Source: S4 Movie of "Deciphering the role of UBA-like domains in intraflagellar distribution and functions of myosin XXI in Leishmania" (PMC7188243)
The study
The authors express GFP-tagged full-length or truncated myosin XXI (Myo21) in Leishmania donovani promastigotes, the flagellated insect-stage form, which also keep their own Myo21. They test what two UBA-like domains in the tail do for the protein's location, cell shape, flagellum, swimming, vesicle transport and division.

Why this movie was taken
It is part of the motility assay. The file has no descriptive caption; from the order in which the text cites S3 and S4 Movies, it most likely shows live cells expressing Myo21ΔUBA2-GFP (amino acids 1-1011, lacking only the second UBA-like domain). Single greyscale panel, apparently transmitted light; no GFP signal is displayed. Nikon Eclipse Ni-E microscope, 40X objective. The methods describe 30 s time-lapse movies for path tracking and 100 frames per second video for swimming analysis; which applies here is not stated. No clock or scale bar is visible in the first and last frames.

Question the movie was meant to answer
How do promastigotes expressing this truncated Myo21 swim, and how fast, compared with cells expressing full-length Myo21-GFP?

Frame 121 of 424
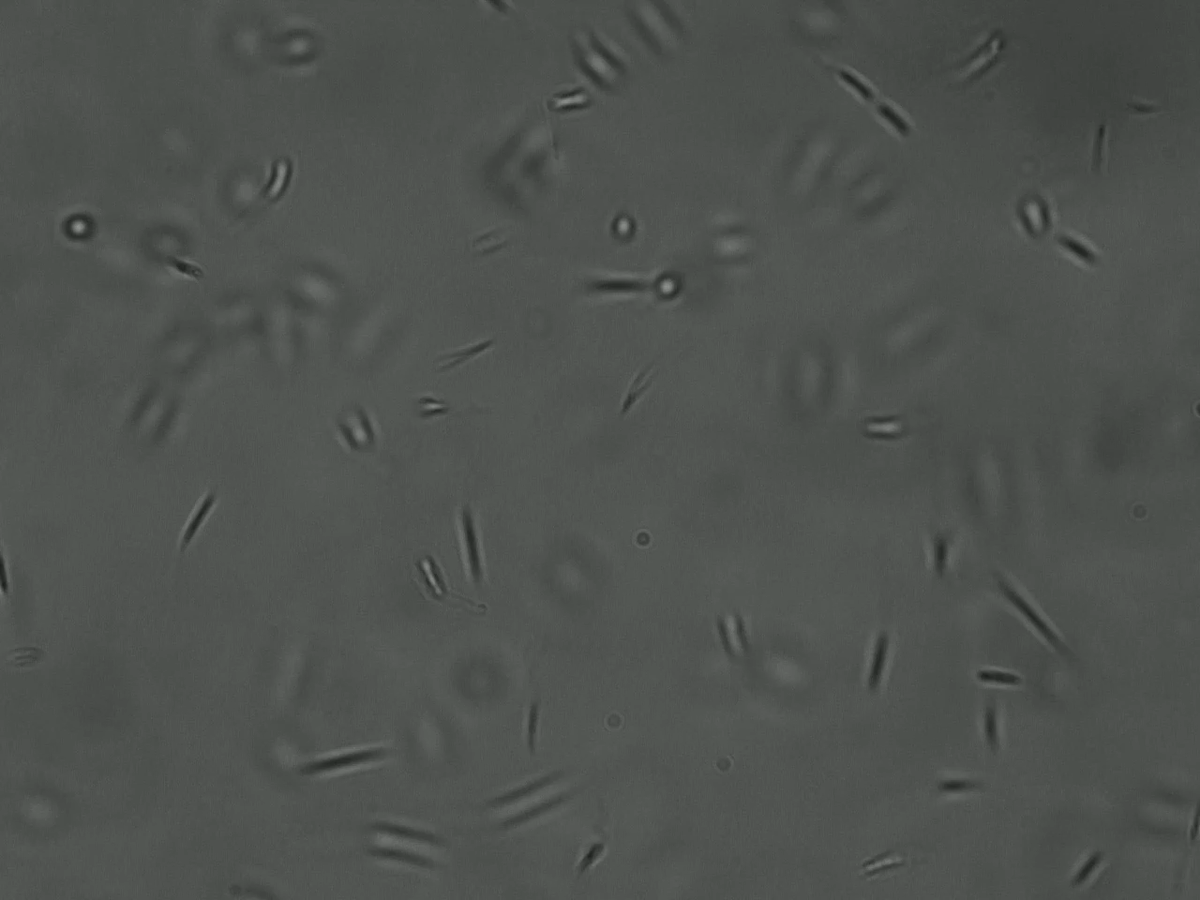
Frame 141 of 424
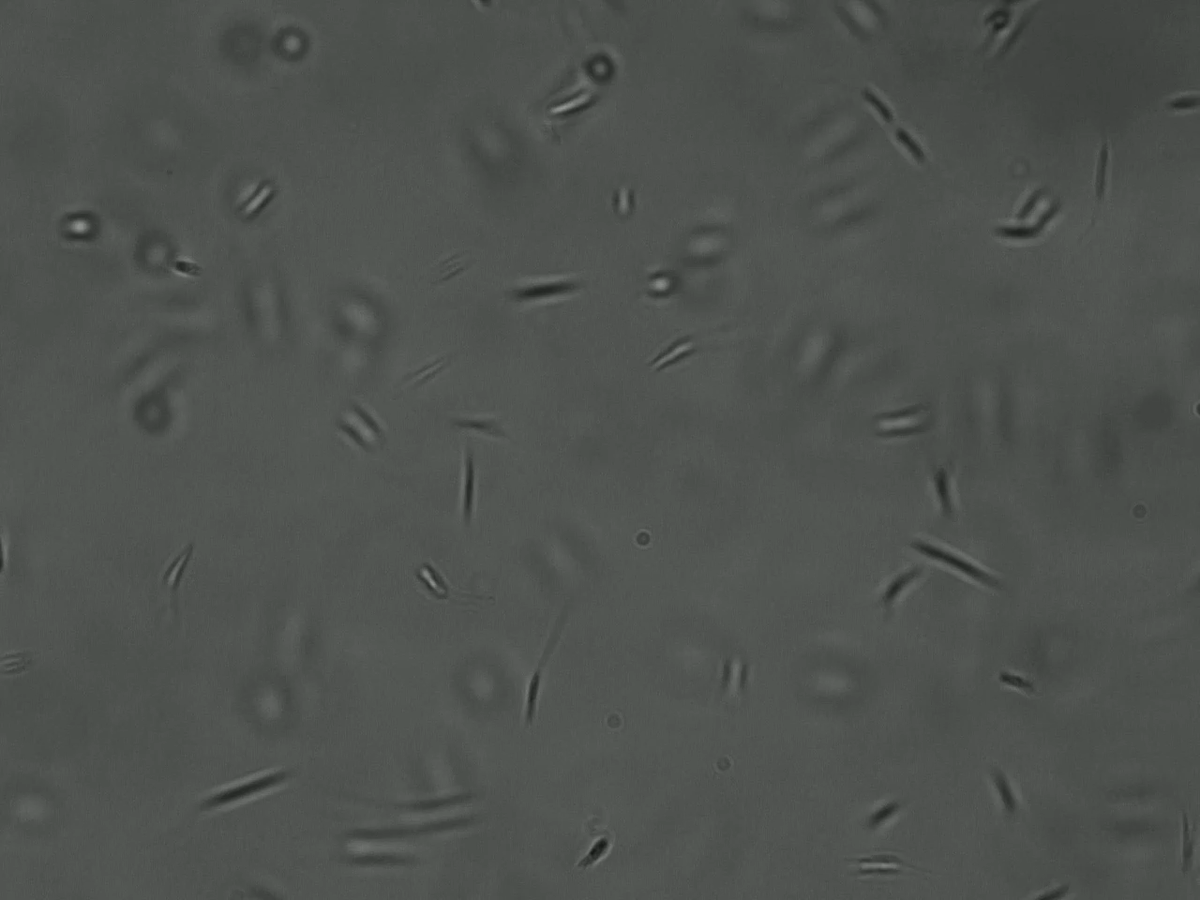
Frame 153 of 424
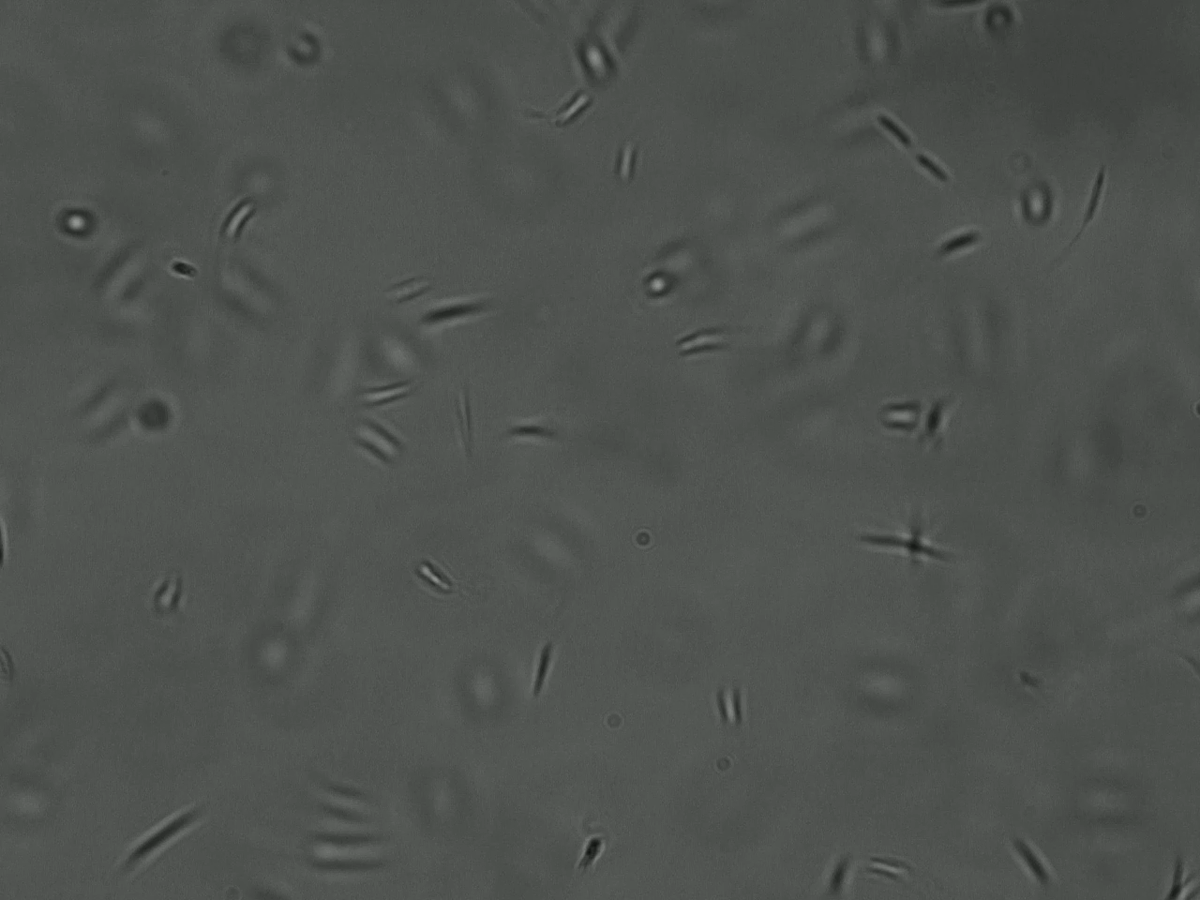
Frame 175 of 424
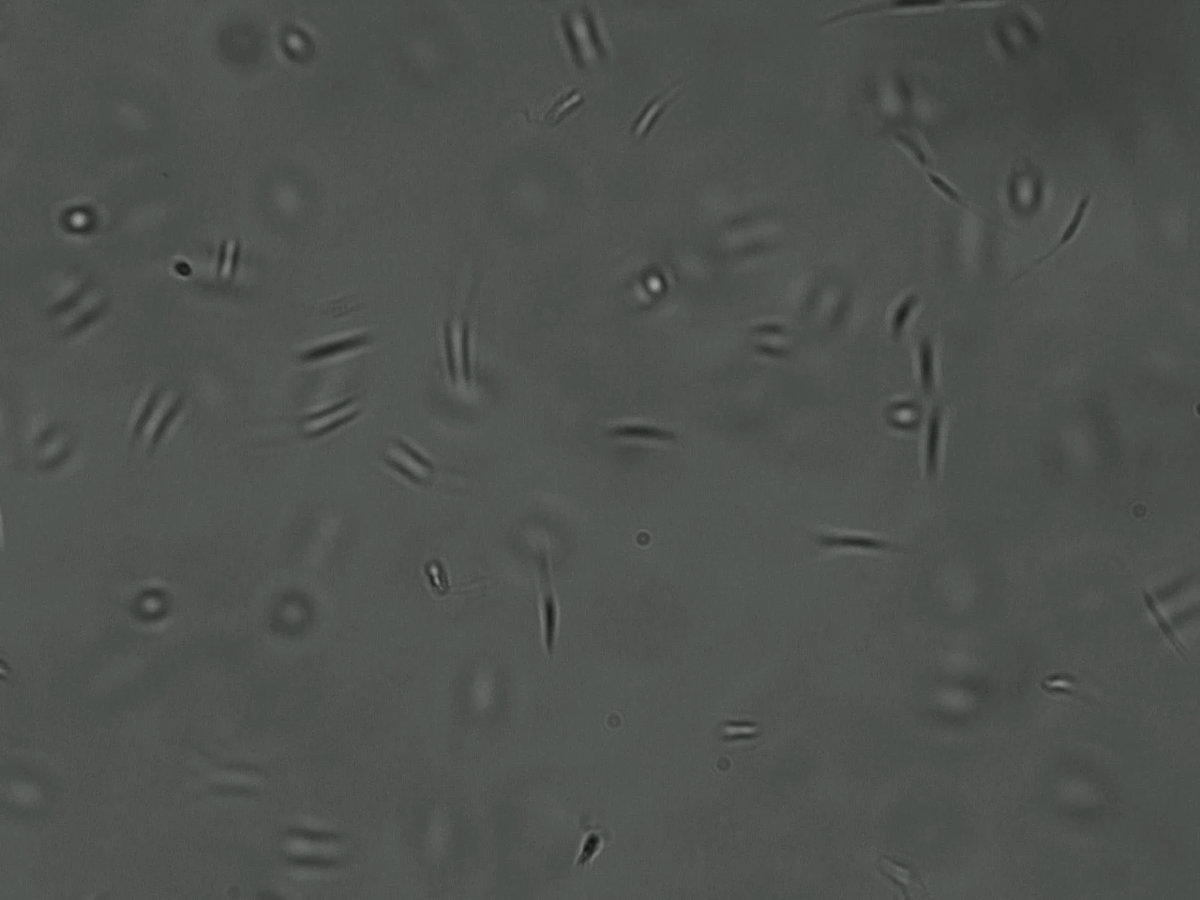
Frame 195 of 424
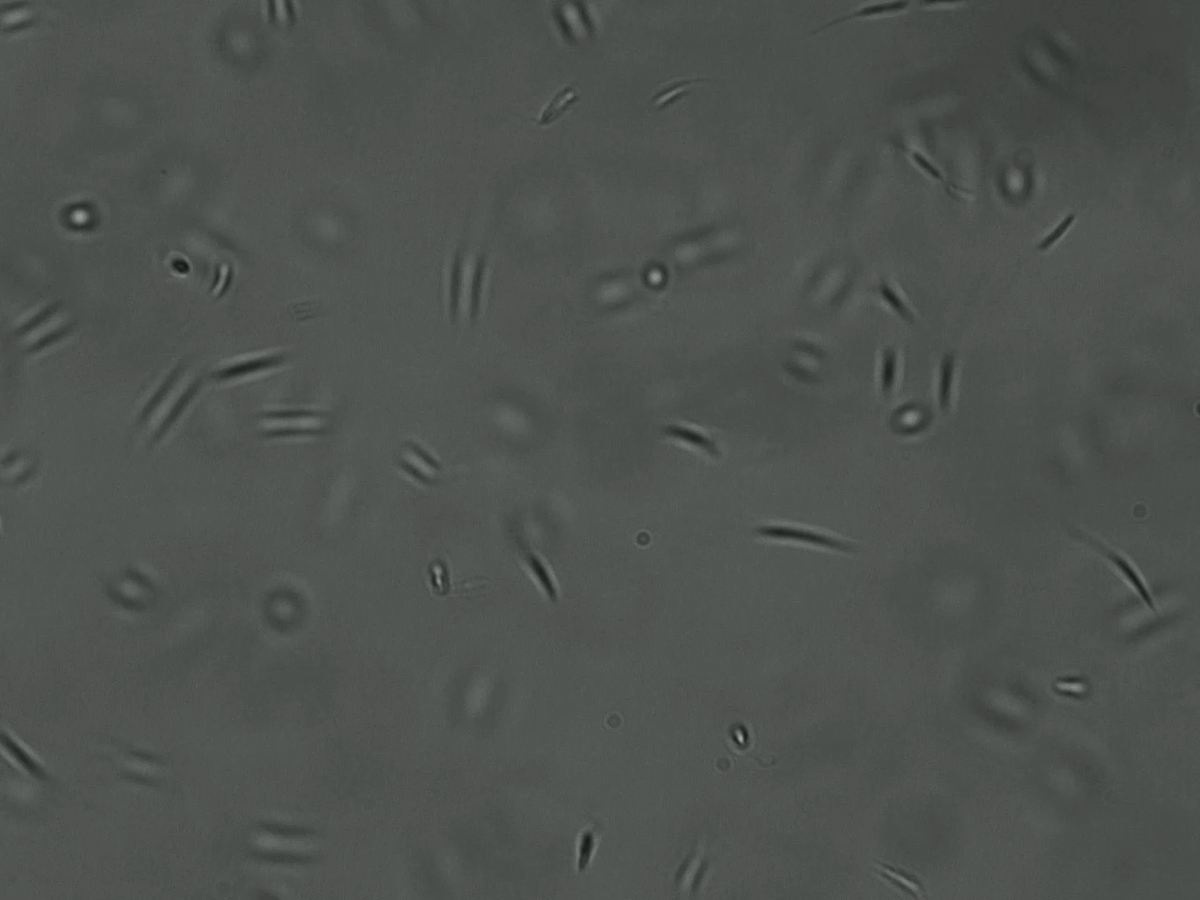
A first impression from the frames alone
A slow swimmer stops, stands end-on, then leaves about 90 degrees off its old heading. Seen: the cell creeps sideways from about 121 to 218 in ever smaller steps while its body foreshortens. It becomes a compact round profile almost in place (about 250-314), then lengthens along a nearly perpendicular axis (about 326-350) and creeps up the field until 423. Knowledge: in promastigotes generally, tip-to-base waves pull the cell forward and asymmetric base-to-tip beats turn it. Inference: the cell may reorient by pitching out of plane, perhaps pivoting on one tip, instead of swinging within the plane. The notes treat end-on profiles as a viewing effect; here the end-on phase separates two headings, which resembles a slow run-pause-turn manoeuvre. Collision, a wall or a loose tether could also cause it.

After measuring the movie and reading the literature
Swimming Leishmania turns a corner through the vertical
One swimming Leishmania cell slows in the picture, points along the microscope's line of sight and leaves about 95 degrees off its old course; a similar-looking turn in the full-length-protein control suggests ordinary three-dimensional turning, though a real slowing during the turn was not excluded.

The test that would decide this observation could not be made: the movie has no calibrated depth, and the automatic comparison with uninterrupted swimming missed the target cell. What follows rests on one measured cell and a few found by eye.

The sequence is real. The movie holds about 41 different images, and one cell can be followed from frame 107 to 424. It moves right at -8 degrees, shrinks from an aspect ratio above 4 to nearly 1, then leaves upward at +88 degrees. It does not strictly stop: in-plane steps fall to about 3.4 px, with one of 1.6 px, then recover to 7 px.

The cell leaves the image plane. Its core flips from dark to bright at 162-173, and its rim widens from 11 to 17.75 px after 314 while one reference cell shows no trend. Together with the foreshortening, this supports pitching towards the optical axis and back.

Three measurements go against the simplest version, a smooth 3D path at steady speed. Steps do not follow projected length: 2.9 px at length 19.8 before the end-on phase, 6.8 px at length 13.7 after it. Rim measures disagree before 303: one rises, one is flat, one shrinks. And about 60 degrees of the heading change falls within two image intervals, 271 to 292, when a blurred neighbour also overlaps the cell. Near the vertical a small tilt can swing the azimuth widely, but a real slowing or pause is about as likely as not. Beat reversal, a wall and neighbour contact are untested.

Similar full turns were seen by eye in two more cells: one in the main movie and one in S1, the full-length movie by citation order. S3 gave only a partial case. So the turn is not confined to this construct, but its frequency is unknown. End-on views do not generally mark turns: 1 of 5 automatic events exceeded 45 degrees, and a cell in S2 goes round repeatedly with little axis change.

The source paper's motility figures show two-dimensional tracks and speeds only. Holographic tracking of L. mexicana already shows 3D turns with slowing, and beat reversal is the known turning mechanism.

Verdict: observation confirmed for one cell; out-of-plane reorientation supported; a pause-turn manoeuvre and its cause untested. Low interest.

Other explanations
1. Real slowing or pause with a turn (for example a base-to-tip beat), which can coexist with pitching. For: steps slower than projected length predicts; flat rim at 238-314; ~60 deg of heading change in two intervals; mechanism known. Against: no beat or depth data; near the vertical a small tilt gives a large azimuth change. ~45%.
2. Pivot on one tip or a tether. For: one edge stays near the same place at 303-325 (by eye). Against: both edges move ~30 px at 194-281 (by eye). ~8%.
3. Deflection at a coverslip. For: focus change to one side. Against: nothing decisive; wall position unknown. Untested, ~15%.
4. Contact with a neighbour. For: contact at 99-119 and overlap at ~281-357, which includes the main heading change. Against: the overlapping cell looks more defocused. ~12%.
5. Identity swap. Against: linked in every image, but the 22.9 px step and the crossing at 119 are weaker links. ~4%.
6. Stage focus drift. Against: one reference cell shows no trend. ~3%.
7. Effect specific to deleting UBA2. Against: 1 similar cell in S1, 1 partial in S3. Frequency untested. ~3%.
Rivals 1, 3 and 4 can coexist with the main explanation.

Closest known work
Nearest, opened in passages: PMC8238501, holographic 3D tracking of L. mexicana. Procyclic cells swim on meandering helical paths; metacyclic cells run straight with sharp turns and a drop in speed. Same: 3D turns and slowing at turns. Differs: species, calibrated 3D, no transfected Myo21 constructs. Left as new: only that one such turn is visible end-on in this movie.
PMC7595685 (passages): tip-to-base beat drives swimming, asymmetric base-to-tip beat rotates the cell; run-and-tumble judged plausible. Differs: beat-level, no end-on turn in the passages read.
PMC6737910 (passages): Leishmania beat plane randomly oriented and not fully planar. Differs: flagellum, not path.
PMC6333917 (passages): simulated promastigotes collide with or are deflected by walls. Differs: simulation.
PMC3358310 (abstract only, not opened): T. brucei run-and-tumble by holography.

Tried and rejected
First automatic tracker crashed; its rerun lost the cell after 194; replaced by seeded tracking. First reference-ring measurement was on the wrong spot and discarded; redone in a check.
Automatic elongated-round-elongated count: 2 events in main (69 and 29 deg, same track), 0 in S1, 0 in S3, 3 in S2 (37, 3, 12 deg). It missed the target, and the S1 cell found by eye, so zeros are not absence. Control windows: median change 19.4 (main, n=7), 9.1 (S1, n=7), 12.5 (S3, n=10), 7.5 deg (S2, n=25). Too few and selected to compare. The 69 deg event was checked by eye; the S2 events were not.
Withdrawn from my first version: that the heading turns gradually over about ten images, that speed and projected length fall in parallel, that S3 shows a full turn, and that nothing was found in S2.
Absolute speed not computed: no trusted pixel size or clock; the S6B scale bar would make the field about 1.8 mm, which does not fit promastigote size.

